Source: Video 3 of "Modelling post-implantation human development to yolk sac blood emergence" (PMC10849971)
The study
The authors mix two kinds of human induced pluripotent stem (hiPS) cells on a flat, coated culture dish and study how the mixture develops, as a model of the early human embryo. One kind (iGATA6) carries a gene circuit that makes the transcription factor GATA6, with the reporter EGFP, when doxycycline is added. The other kind is called wild type (WT) and does not carry the GATA6 circuit.

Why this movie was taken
It follows a single structure live in a doxycycline-induced culture. Green is EGFP, marking induced iGATA6 cells. Orange is the paper's colour for WT cells; the exact live label is not stated for this movie (some WT cells carry the red reporter mKate). There is one panel. It looks like a side view with the dish at the bottom, but the caption does not say so. The printed clock runs from 55.0 to 112.5 h, apparently in steps of about 0.5 h; its zero point is not stated, but is probably induction. Scale bar 50 µm.

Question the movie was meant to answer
How do the shape and internal arrangement of one structure change over this period, if at all?

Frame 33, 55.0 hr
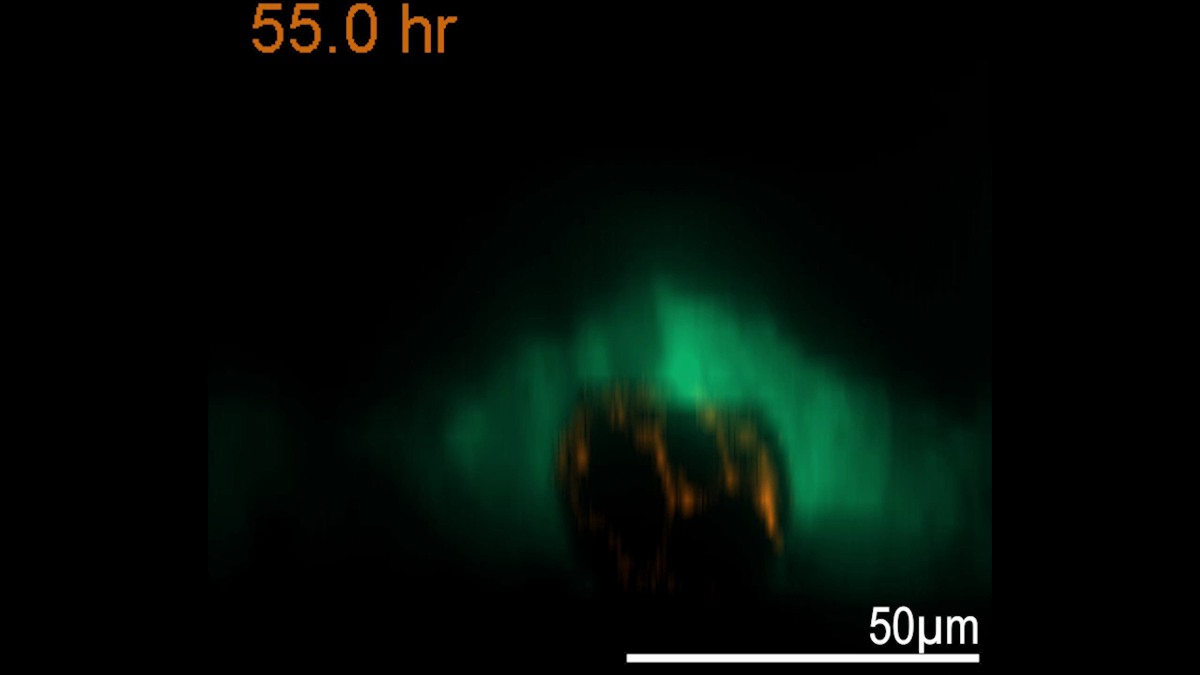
Two human pluripotent populations share this dish, and their interaction is what the movie probes. In iGATA6 cells, doxycycline switches on GATA6, a transcription factor known to push pluripotent cells toward extra-embryonic endoderm, the lineage that in the embryo includes hypoblast and yolk-sac endoderm. WT cells lack the circuit, so any change in their fate or shape must come from their own programme and from neighbours' signals, matrix and mechanical confinement. In other work, endoderm-like cells lay down laminin-rich basement membrane, which can orient pluripotent cells into a polarised epithelium that opens a lumen. The question is whether this WT cluster reorganises in that way.

At 55 h the two populations are already sorted. The WT cells form a compact cluster about 33 µm wide, and EGFP-positive iGATA6 cells flank it and arch over its top, assuming this is a side view with the dish below. EGFP is uneven, strongest over the crown, probably reflecting differing circuit expression between cells. The WT signal traces the cluster's edge and internal partitions, as a cell-border label would. The dark compartments between are therefore probably unlabelled cell interiors, although a small cavity cannot be excluded. I see no clear central lumen yet.

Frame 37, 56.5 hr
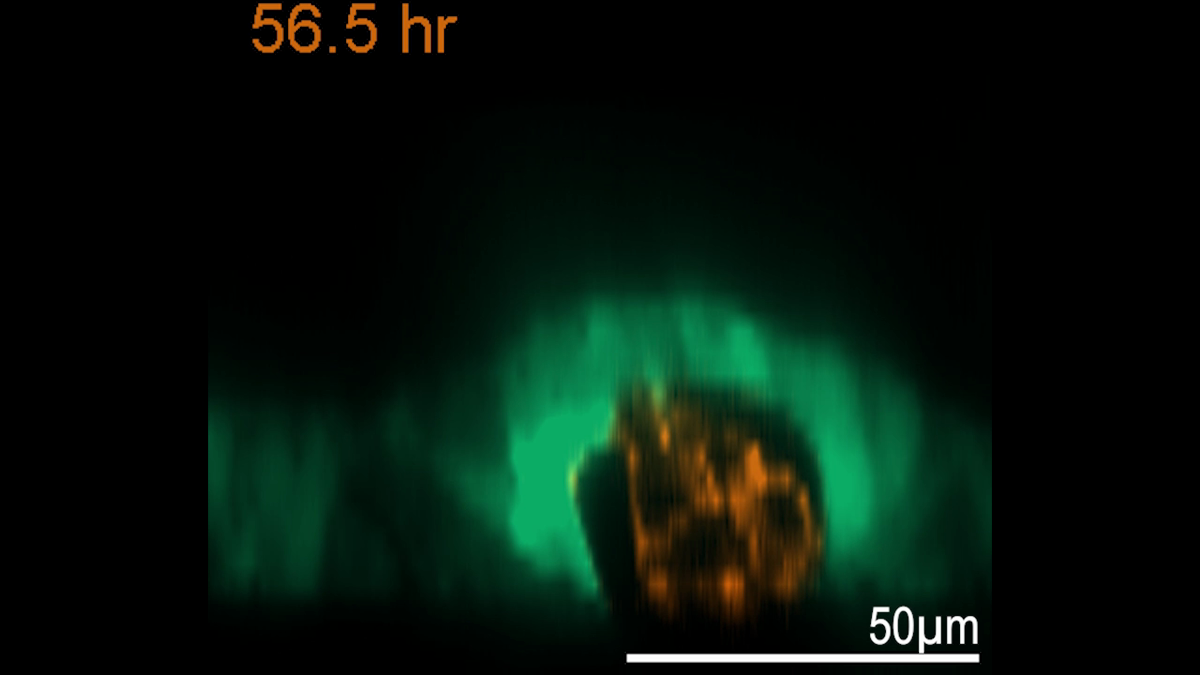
The WT cluster is still a compact mass capped by iGATA6 cells, but its cells are changing neighbours and shape inside that cover. Its overall width stays near 33–35 µm, while the internal borders take a different pattern at almost every time point. Some of this is probably real jostling, as pluripotent cells in small colonies are motile and divide often. Part may be a shifting optical section, since the outline and signal at the base also jumped in the first half hour.

By 56.5 h a tall, unlabelled compartment, roughly 8 by 23 µm, lies between the WT borders and the iGATA6 flank. A thin rim of WT signal follows part of its outer side, so it is most likely the interior of one elongated WT cell, though a fluid gap is possible. Its edge position argues against a central lumen. The intensely EGFP-positive cell beside it appeared by 56.0 h, too abruptly for new GATA6-circuit expression; it probably moved into the section.

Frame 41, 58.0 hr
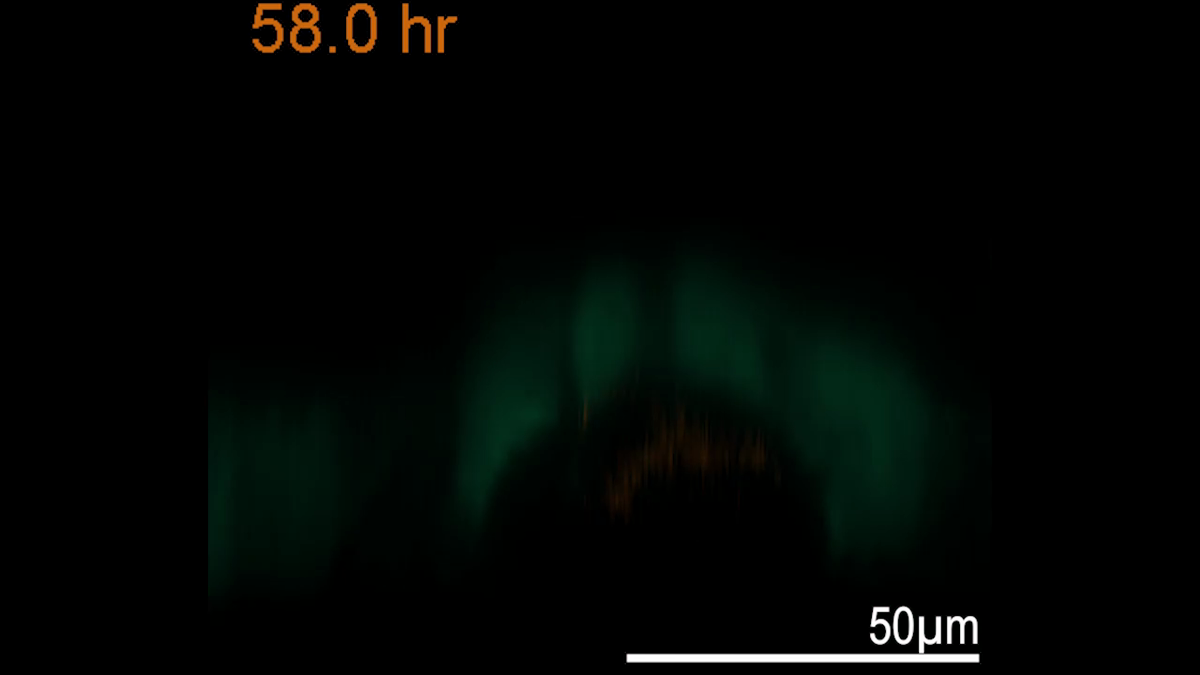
The WT cluster appears to broaden beneath its iGATA6 cover, from about 36 µm across at 57.0 h to about 42 µm at 57.5 h, perhaps through cell growth, division or spreading. The intensely EGFP-positive iGATA6 cell on its flank is seen as a thin crescent by 57.5 h, as if squeezed by the cluster, though a shifted section could give the same result. The tall flank compartment largely gives way to WT-bordered, faintly labelled cells, which argues against a stable fluid gap. WT label also concentrates around a small central pocket at 57.5 h. This could be crowded membranes or an early apical focus, but a single time point cannot establish a lumen.

By 58.0 h both signals collapse together and the lower WT signal disappears. EGFP is normally stable for many hours, so this is most likely lost focus or illumination, not GATA6 shutdown, WT death or a cavity. The surviving EGFP arch shows that the iGATA6 cover persists.

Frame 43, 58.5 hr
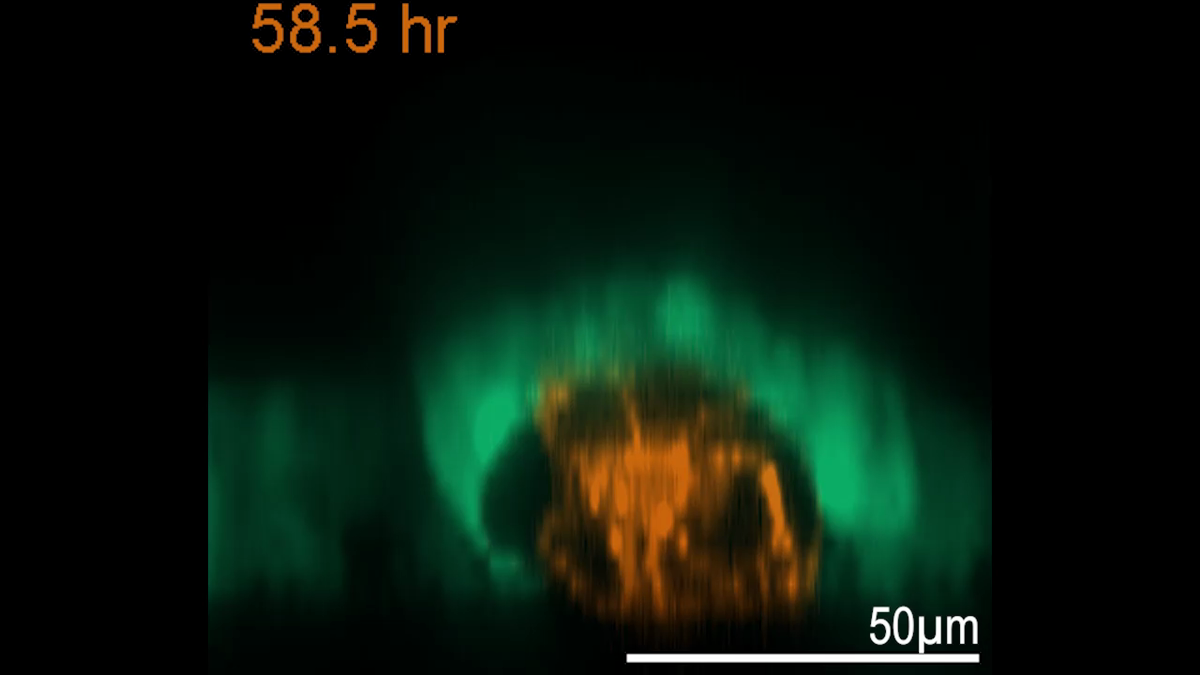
The WT cluster and its iGATA6 cover come through the 58.0 h signal loss intact. EGFP and WT label recover together within half an hour, too fast for both populations to resynthesise reporter, which supports an imaging dropout.

The WT cells, labelled across about 40 µm, keep roughly their 57.5 h width, but their strongest label now lies inside the cluster as dense patches and streaks. A dimmer band up to about 10 µm deep separates these from the iGATA6 crown. This could mean that outer WT cells are aligning radially, with membrane crowding at their inner ends, an early step toward a rosette. Bright individual cells or a different section could look the same. The small dark pocket beside a bright streak is off-centre and could be a cell interior, so it is not evidence of a lumen.

An unlabelled compartment, about 9 by 19 µm, again separates WT label from one iGATA6 flank. With little WT border on its outer side, a fluid gap remains possible, as does an unlabelled cell.

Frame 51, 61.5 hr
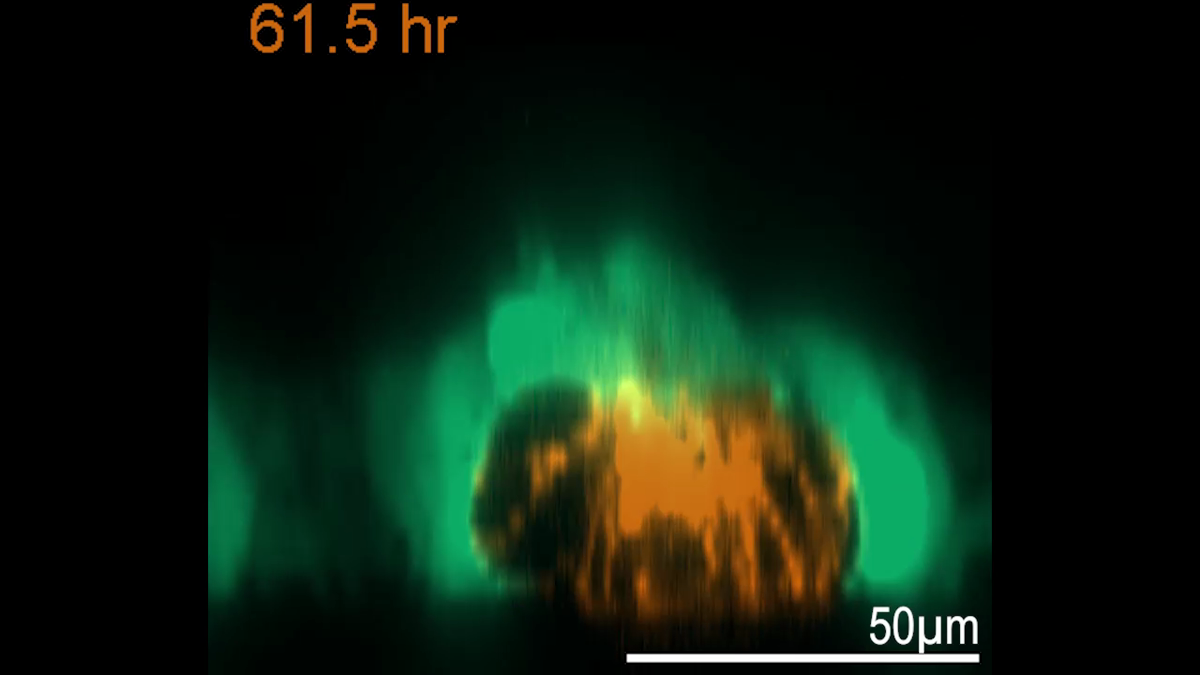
The WT cluster widens beneath its iGATA6 cover. Counting the flank compartment, it spans about 55 µm, up from 48 µm at 58.5 h, probably through growth and division, although a shifted section could contribute. At 59.0 h the lower tissue goes dark and returns by 59.5 h, a second brief signal dropout that both populations survive. By 61.0 h the flank compartment is round, about 21 µm across and rimmed by WT label, so the earlier fluid-gap reading now looks less likely than a WT cell. At 61.5 h labelled patches cross it, as if a rounded mitotic cell had divided, but no chromosomes are visible and a cavity is not ruled out.

A solid WT-labelled patch builds from 59.5 h, reaches the crown by 60.0 h and is about 21 µm wide by 61.5 h. It sits at the display's maximum, so any fine structure inside it, including a small slit, would be hidden. Brighter cells or dense membrane lying in the section could explain it. It replaces the dim outer band, weakening the idea of membrane crowding only at inner ends. Streaks fanning toward the dish suggest elongated cells, but no central lumen is evident.

iGATA6 cells still enclose the cluster, with stronger EGFP on its flanks; mixed signal at the crown probably reflects close contact or axial blur.

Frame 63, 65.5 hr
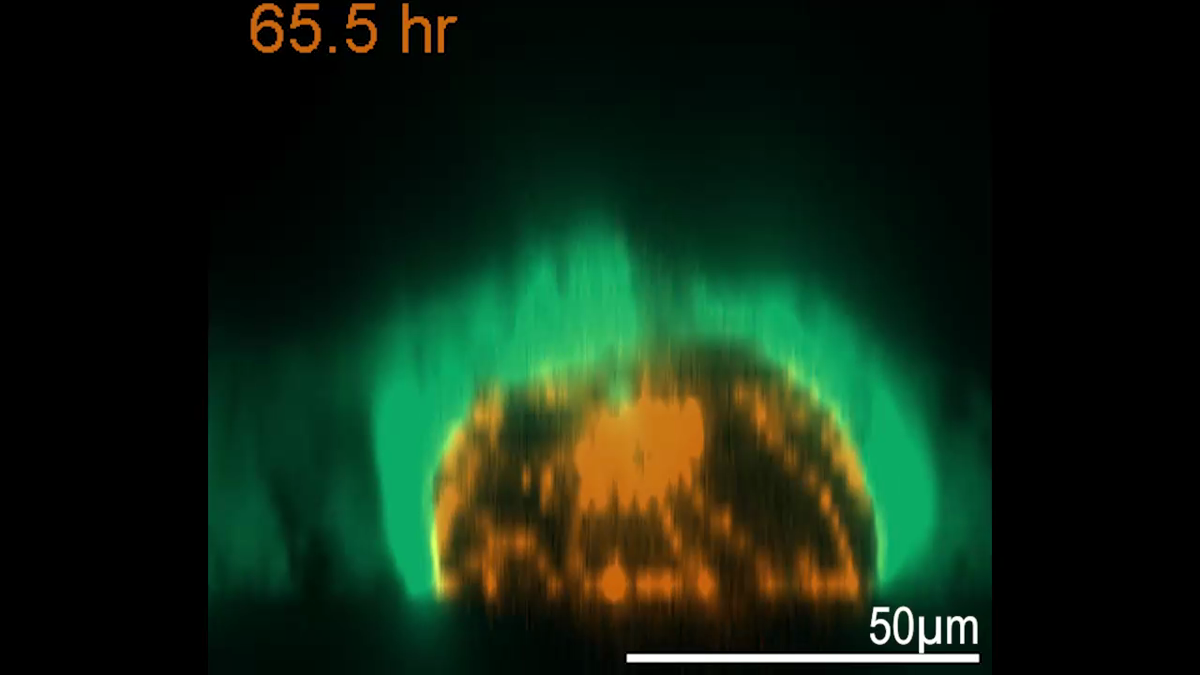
The WT cluster is growing into a smooth, broad dome, and its interior shows the first hint of central organisation. It spans about 64 µm, up from 55 µm, and WT label meets the iGATA6 layer along both flanks. Growth and division probably drive this, with the cover moulding the outline.

The solid WT-labelled patch persists throughout, so it is unlikely to be a transient section artefact. It spreads to about 32 µm by 64.0–65.0 h, sending arms toward the dish around dark, probably cellular compartments. By 65.5 h it is a compact, central 18 µm mass, separated from the crown by dimmer tissue. Cells converging on an apical centre could produce this, as could a few bright cells or label filling a lumen; so abrupt a compaction may partly reflect a shifted section.

An EGFP-positive body enters the flank compartment near the dish at 62.5–63.5 h. This revives the fluid-gap reading that I had discounted. WT-labelled cells occupy that flank by 65.5 h, so any gap has closed in this section.

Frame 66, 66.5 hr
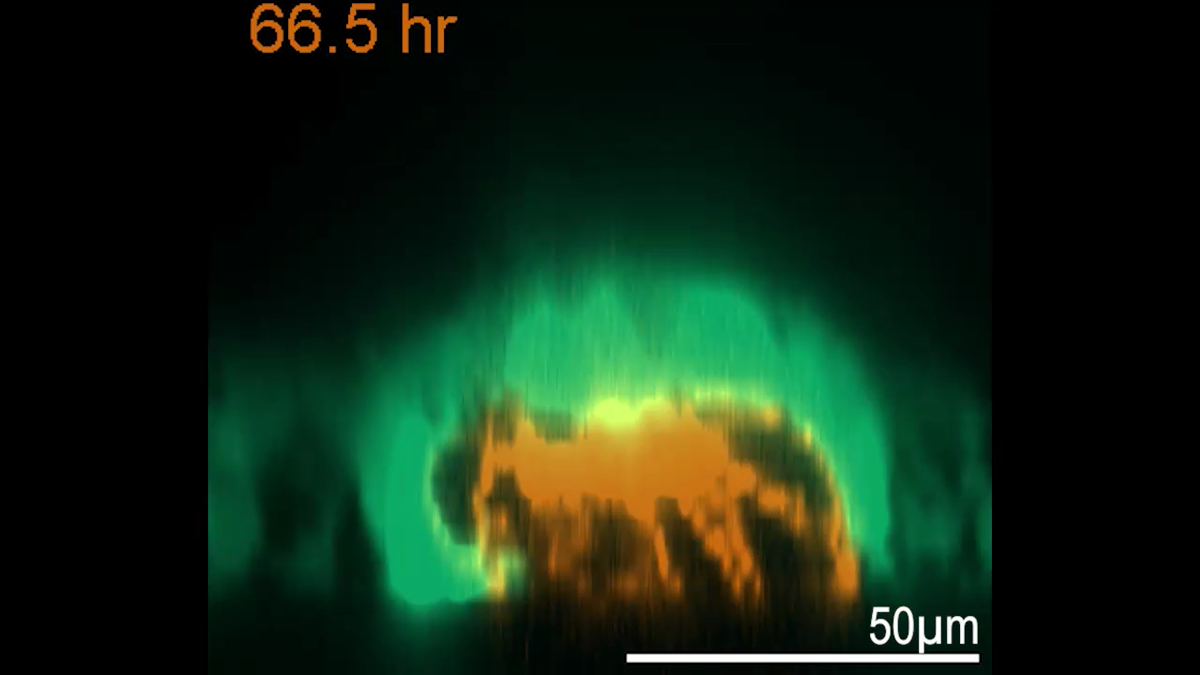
The WT cluster does not hold the compact central organisation suggested at 65.5 h. Its bright mass re-expands from about 18 to 32 µm by 66.0 h and 35 µm by 66.5 h, lying again against the iGATA6 crown. The isolated centre I described was therefore transient or a different section. Arms of WT label still run from the mass toward the dish between dark, probably cellular, compartments. This fits tall cells sharing a membrane-rich region, but bright cells or label filling a cavity could look the same; no unlabelled central lumen is visible.

The WT dome also lowers from about 36 to 29 µm by 66.0 h under a thicker iGATA6 crown, perhaps through cell rearrangement, or because the section moved. At one flank, WT label retreats and an unlabelled space reappears, narrowing to about 6 µm by 66.5 h. An EGFP-positive foot extends beneath it to meet WT cells. With iGATA6 signal on its outer side and base, a gap between the populations is again plausible.

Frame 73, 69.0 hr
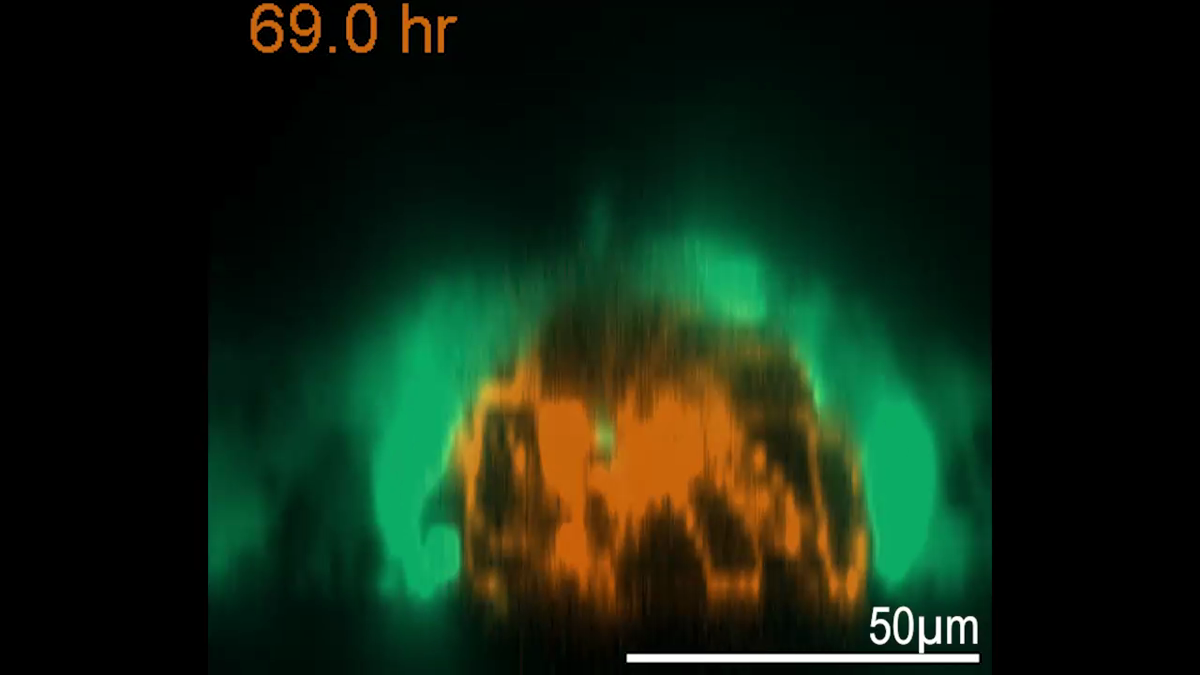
The WT cluster is doming upward, and its cells now surround the bright mass on more sides, which strengthens the rosette-like reading. Its height rises over successive time points from about 29 to 42 µm, while its width stays near 54–61 µm. Growth, division or cells becoming taller could explain this. From 67.0 h, dark compartments appear between the mass and the crown. By 68.5 h WT-labelled partitions separate some of them, so they are probably cells, although that zone blurs by 69.0 h. The mass could be a shared apical region, bright cells or a label-filled cavity; no clear unlabelled lumen is visible.

A mixed-signal spot at the crown at 67.0 h ends as a small EGFP-positive spot inside the mass. WT tissue has risen around it more than it has sunk, so it may be an engulfed iGATA6 fragment or protrusion.

The iGATA6 crown becomes dimmer and patchier, perhaps stretched, while its flanks stay bright. The flank gap closes by 67.5 h, leaving only a small basal space at 69.0 h.

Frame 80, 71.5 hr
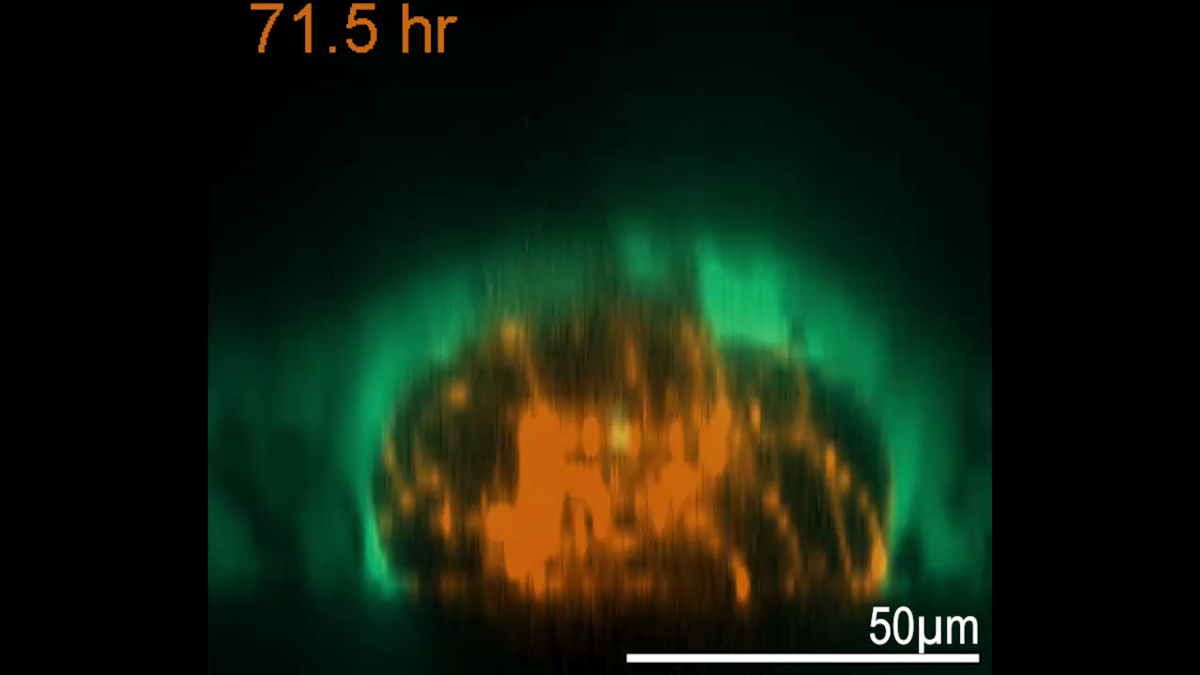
The WT cluster is spreading sideways within its iGATA6 cover, and the cover thins as it does so. WT tissue widens from about 58 µm to 66 µm by 69.5 h and about 74 µm by 71.5 h, while its height stays near 40 µm. Growth and division could drive this, though the fast first step, when WT cells fill the small basal flank space, suggests rearrangement or a shifted section too. The thick iGATA6 cells on the flanks, roughly 10 µm deep, give way to thin EGFP-positive layers, one flank by 70.5 h and the other by 71.5 h. They may be stretching around the cluster or leaving the section.

The bright WT mass splits around the EGFP-positive spot and breaks into patches by 71.0 h, then partly refills. This weakens my reading of one shared apical region or label-filled cavity. The spot itself persists, consistent with a trapped iGATA6 fragment. Slender WT borders fan along one flank, suggesting elongated cells, but no clear lumen has opened.

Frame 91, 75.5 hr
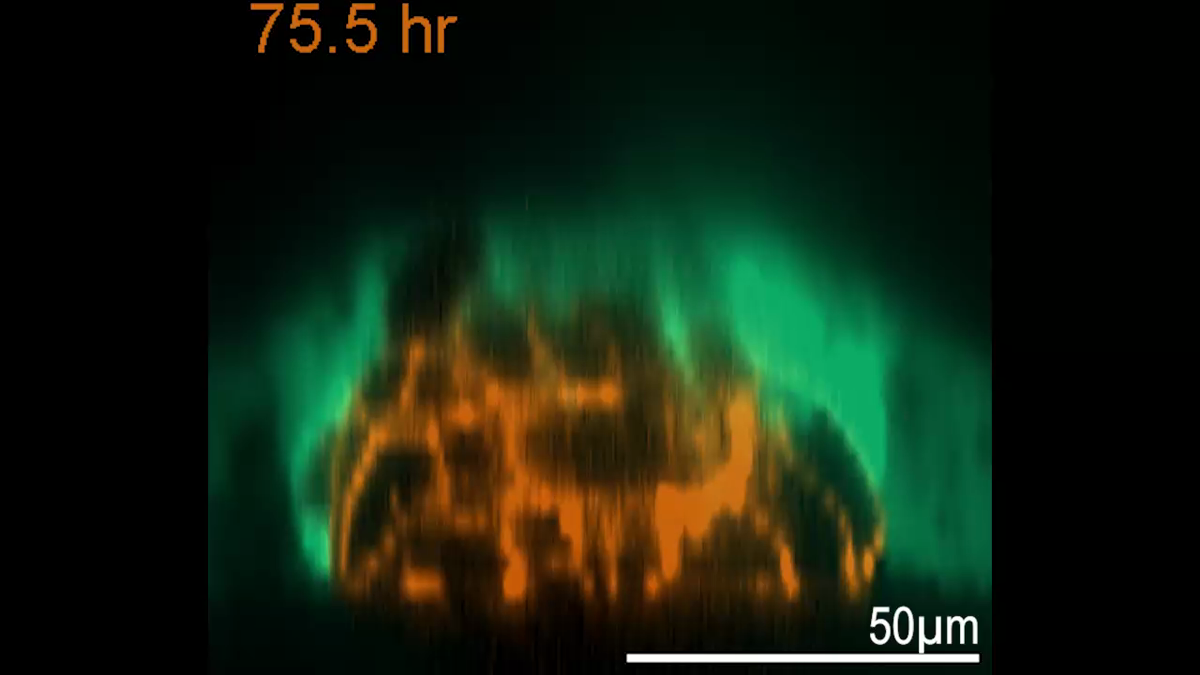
The WT cells are resolving into an array of bordered cells, and a candidate central lumen appears among them. The solid WT-labelled mass breaks into partitions by 75.5 h, leaving one large patch off-centre, while elongated cells curve along both flanks. Within the mass, a slit about 3 µm deep at 73.0 h gives way by 73.5 h to a label-rimmed compartment about 13 by 7 µm. It is still similar in size at 74.0 h, becomes indistinct at 74.5–75.0 h, and a compartment of about 20 by 10 µm stands there by 75.5 h. Fluid entering a shared apical space could do this, but faint label inside and the interruption mean large cell interiors or a shifting section remain possible.

The cluster widens from about 73 to 79 µm at similar height, probably by growth. Bulky iGATA6 cells reappear on its flanks, so the thinning I described was not lasting. From 73.0 h an unlabelled pocket interrupts one shoulder of the cover: a low-EGFP cell or a gap. The EGFP spot climbs out of the mass, from about 22 to 33 µm above the dish between 72.5 and 74.0 h, and ends as an upright streak near the roof. It may be an iGATA6 fragment pushed back toward its cover, or a protrusion withdrawing.

